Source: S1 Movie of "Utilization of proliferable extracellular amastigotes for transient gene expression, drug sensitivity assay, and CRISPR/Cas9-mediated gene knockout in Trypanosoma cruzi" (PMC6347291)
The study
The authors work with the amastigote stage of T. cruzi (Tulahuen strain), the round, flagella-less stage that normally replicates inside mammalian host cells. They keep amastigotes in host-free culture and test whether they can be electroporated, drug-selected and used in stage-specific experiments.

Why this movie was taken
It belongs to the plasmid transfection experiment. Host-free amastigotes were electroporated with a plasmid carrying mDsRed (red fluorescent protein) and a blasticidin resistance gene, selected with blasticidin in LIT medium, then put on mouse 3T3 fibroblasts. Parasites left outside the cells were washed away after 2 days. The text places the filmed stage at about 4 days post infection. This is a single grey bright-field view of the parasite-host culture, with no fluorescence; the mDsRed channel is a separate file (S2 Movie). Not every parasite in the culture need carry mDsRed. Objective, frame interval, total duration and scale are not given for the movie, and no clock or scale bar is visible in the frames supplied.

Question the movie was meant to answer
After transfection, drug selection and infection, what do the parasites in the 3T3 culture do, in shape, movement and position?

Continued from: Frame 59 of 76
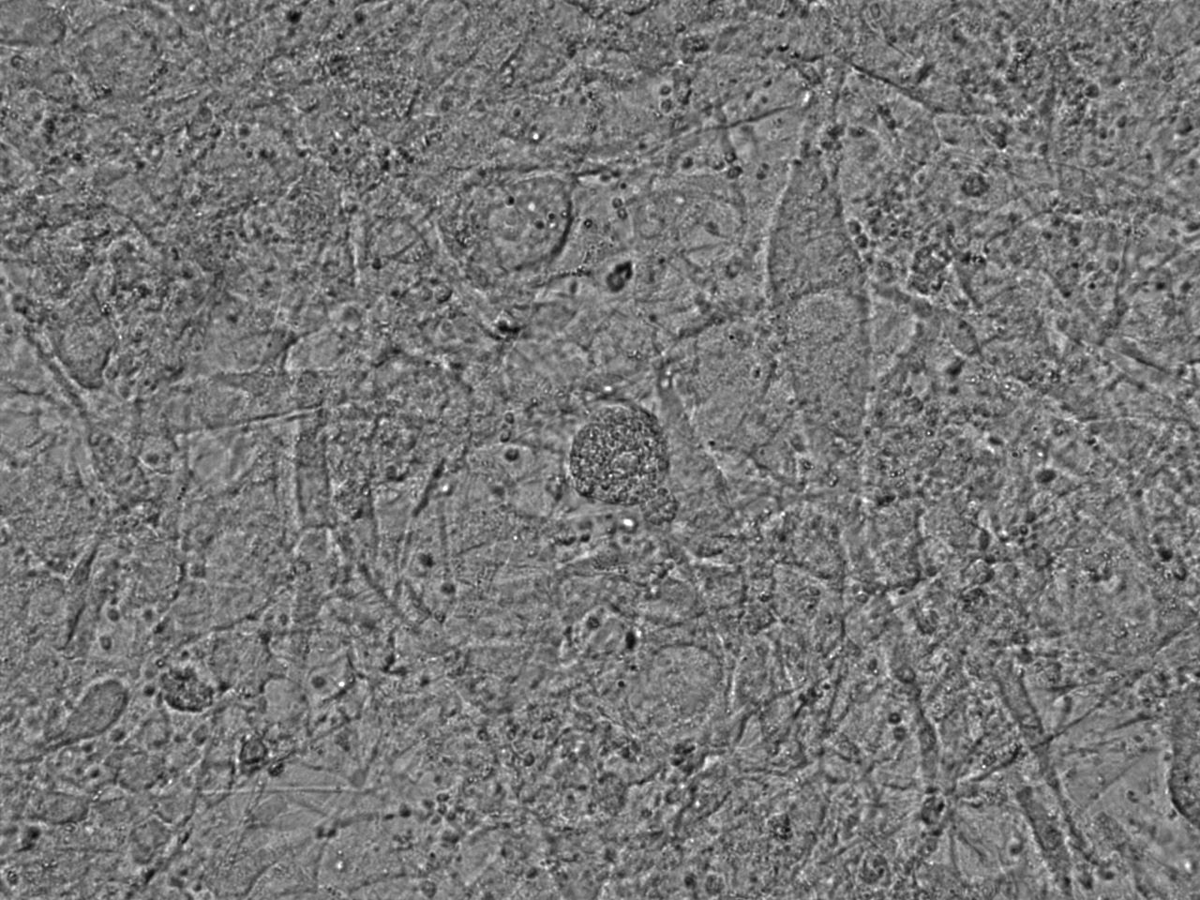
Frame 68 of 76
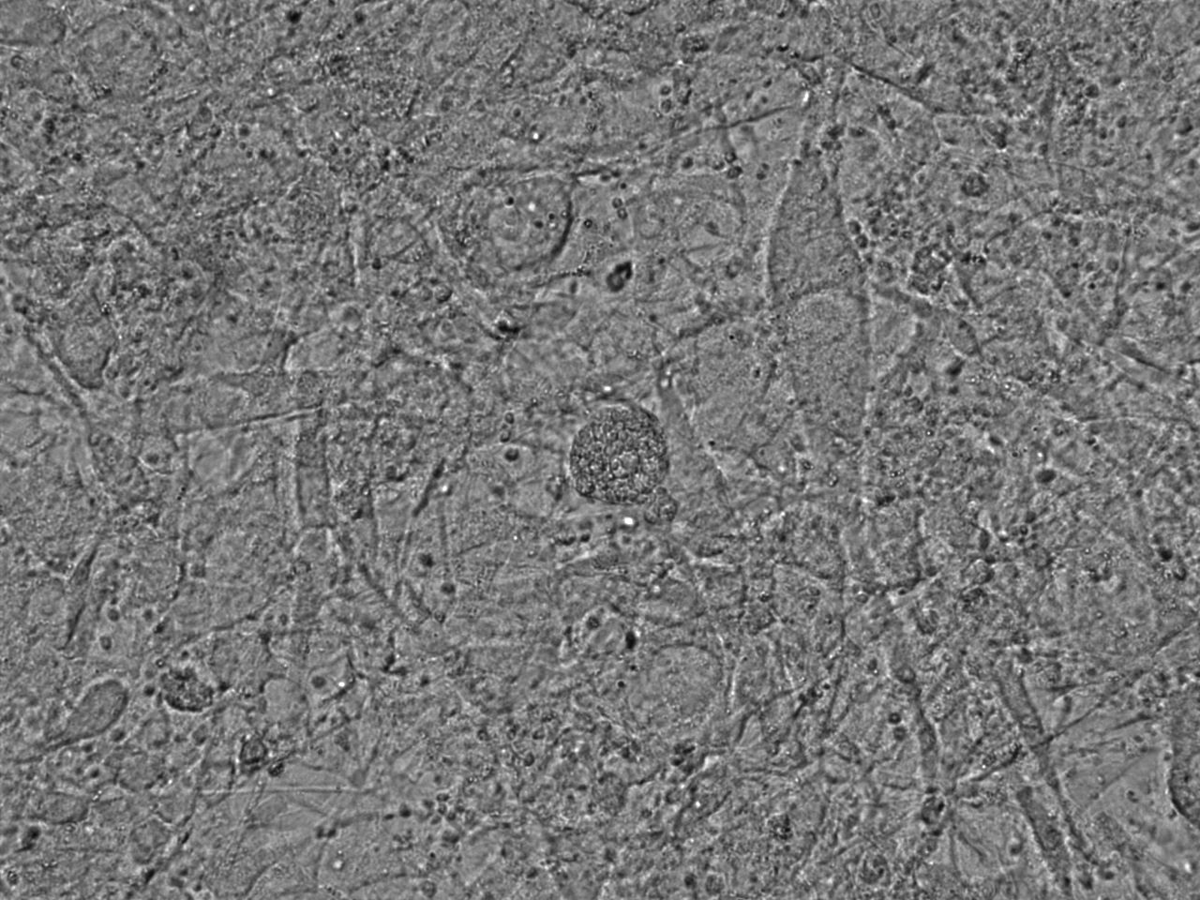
The parasites in the packed cell keep mixing without any step toward rupture. Rounded profiles fill most of the cell, short parallel profiles show briefly near its lower edge, and small bodies now lie over part of the ring-like structure, which still holds its place. The boundary and the cell's size are unchanged. Continuous exchange of similar-sized bodies around a fixed centre is what a cell crowded with moving parasites should show. The parallel profiles would fit elongated forms lying side by side, though no flagellum is resolved. In the bulge, dark bodies collect at the outer rim for a few frames and then move back among the others. They reach the edge without crossing it, so nothing is released.

The round bodies clustered beside the long central fibroblast keep their arrangement, with none visibly dividing or swimming. To one side, the lamella settles, with one diagonal streak becoming straighter, and the dark spot stays at the corner of the clear host region. No slender parasite can be followed through the host cytoplasm.

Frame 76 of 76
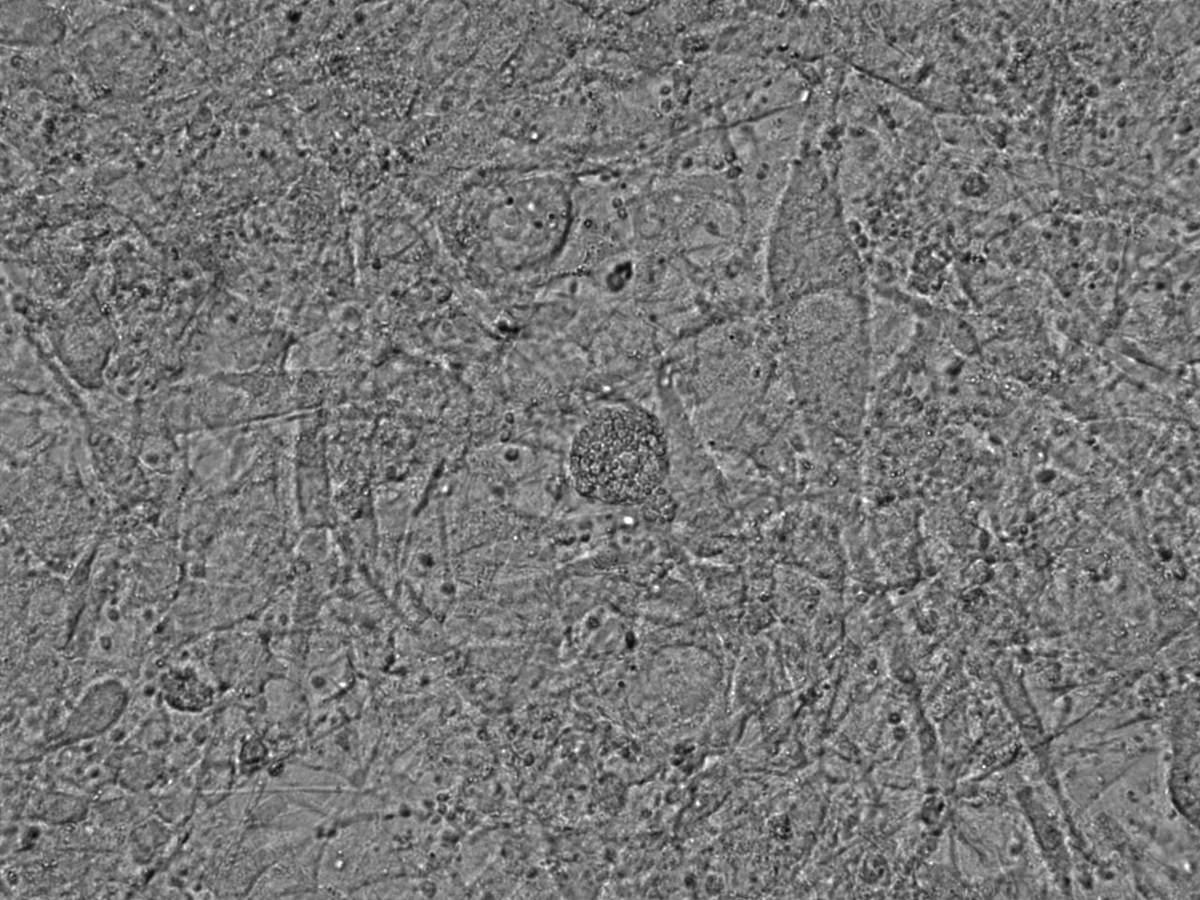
The host cytoplasm to one side is still settling. A straight diagonal streak stands out beside the clear, smooth area, close to where one strengthened and then broke up earlier, while the cell edges around it hold. The partial return fits a fold in a lamella that gathers along the same line as it retracts. A slender parasite turning in a confined space is less likely, because the streak stays anchored, changes slowly and has no moving labelled body at its site in the companion recording. The dark spot at the corner of the clear host region stays, having not moved off again.

The packed cell ends as it began, with parasites exchanging places inside an intact boundary and in the attached bulge, around a ring-like structure that has not moved. The round bodies beside the long fibroblast stay put. The movie therefore ends with an infected, still unruptured fibroblast in an attached host layer, and no visible division or release. Bright-field alone cannot assign stage. The companion mDsRed recording shows some bodies in this cell elongating, bending and sliding past rounder ones that hardly move, which fits differentiation under way in some of its parasites.

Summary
*T. cruzi* amastigotes normally divide in the host cytosol, then become flagellated trypomastigotes that leave as the cell ruptures. This movie, near day 4 after infection, shows an attached 3T3 layer that holds its shape from frame 1 to 76. The rounded cell near the centre is a heavily infected fibroblast: the companion mDsRed recording of the same field fills it and its attached bulge with labelled bodies. These parasites change places throughout, around a ring-like structure that keeps its position and carries little mDsRed, probably the host nucleus or a large vacuole. The cell's size and boundary do not change. Elsewhere the changes are slower and mostly belong to the host. A dark veil of thin cytoplasm withdraws between frames 1 and 34, and a diagonal streak at its end strengthens by frame 42, breaks up by frame 51 and partly returns by frame 76, which fits a gathering lamella. An unlabelled dark body flexes in one host cell, slides along its edge from about frame 34 and lodges at the corner by frame 59. With no clock, frame numbers are the only timing.

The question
In bright-field the answer is partial; with the mDsRed recording it is much clearer. Transfected, drug-selected parasites have infected the fibroblasts and multiplied or accumulated in them. In one cell they move vigorously but stay confined (frames 1 to 76). In the companion recording some of its bodies elongate, bend and slide past rounder, steadier ones, which fits amastigotes differentiating toward trypomastigotes. Labelled clusters in other host cells keep their positions, as amastigotes would. The scattered dark round bodies are not a reliable sign of infection, since most carry no mDsRed. No flagellum is resolved, and no division, complete change of stage, rupture or escape is seen. With no untransfected control, normal timing cannot be judged.

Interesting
1. Motion is concentrated in one infected cell while labelled parasites elsewhere stay still. That cell may have reached differentiation first, or its rounded, fluid interior may let parasites move more freely. I am confident of the contrast and moderately confident of the first cause. Stage markers and a flagellar label after live imaging would test it.

2. Within that cell, elongated moving bodies lie beside round, nearly still ones. In other work, replicating amastigotes and trypomastigotes share a host cell because differentiation is not synchronised (PMC7112235), and this cell may be another case. My confidence is moderate, since round profiles can be slender bodies seen end-on. A flagellar marker with DNA staining of nucleus and kinetoplast would settle it.

3. The cell is churned from within for the whole movie, and bodies press to the rim of its bulge (frames 61 to 65), yet its outline holds. In other work, cells full of highly motile trypomastigotes keep an intact membrane until sudden rupture, which parasite proteases and motility are proposed to trigger together (PMC8262949). Whether this cell is near that point is a guess. Longer imaging with a cytosolic dye and an actin marker would show when the barrier fails.

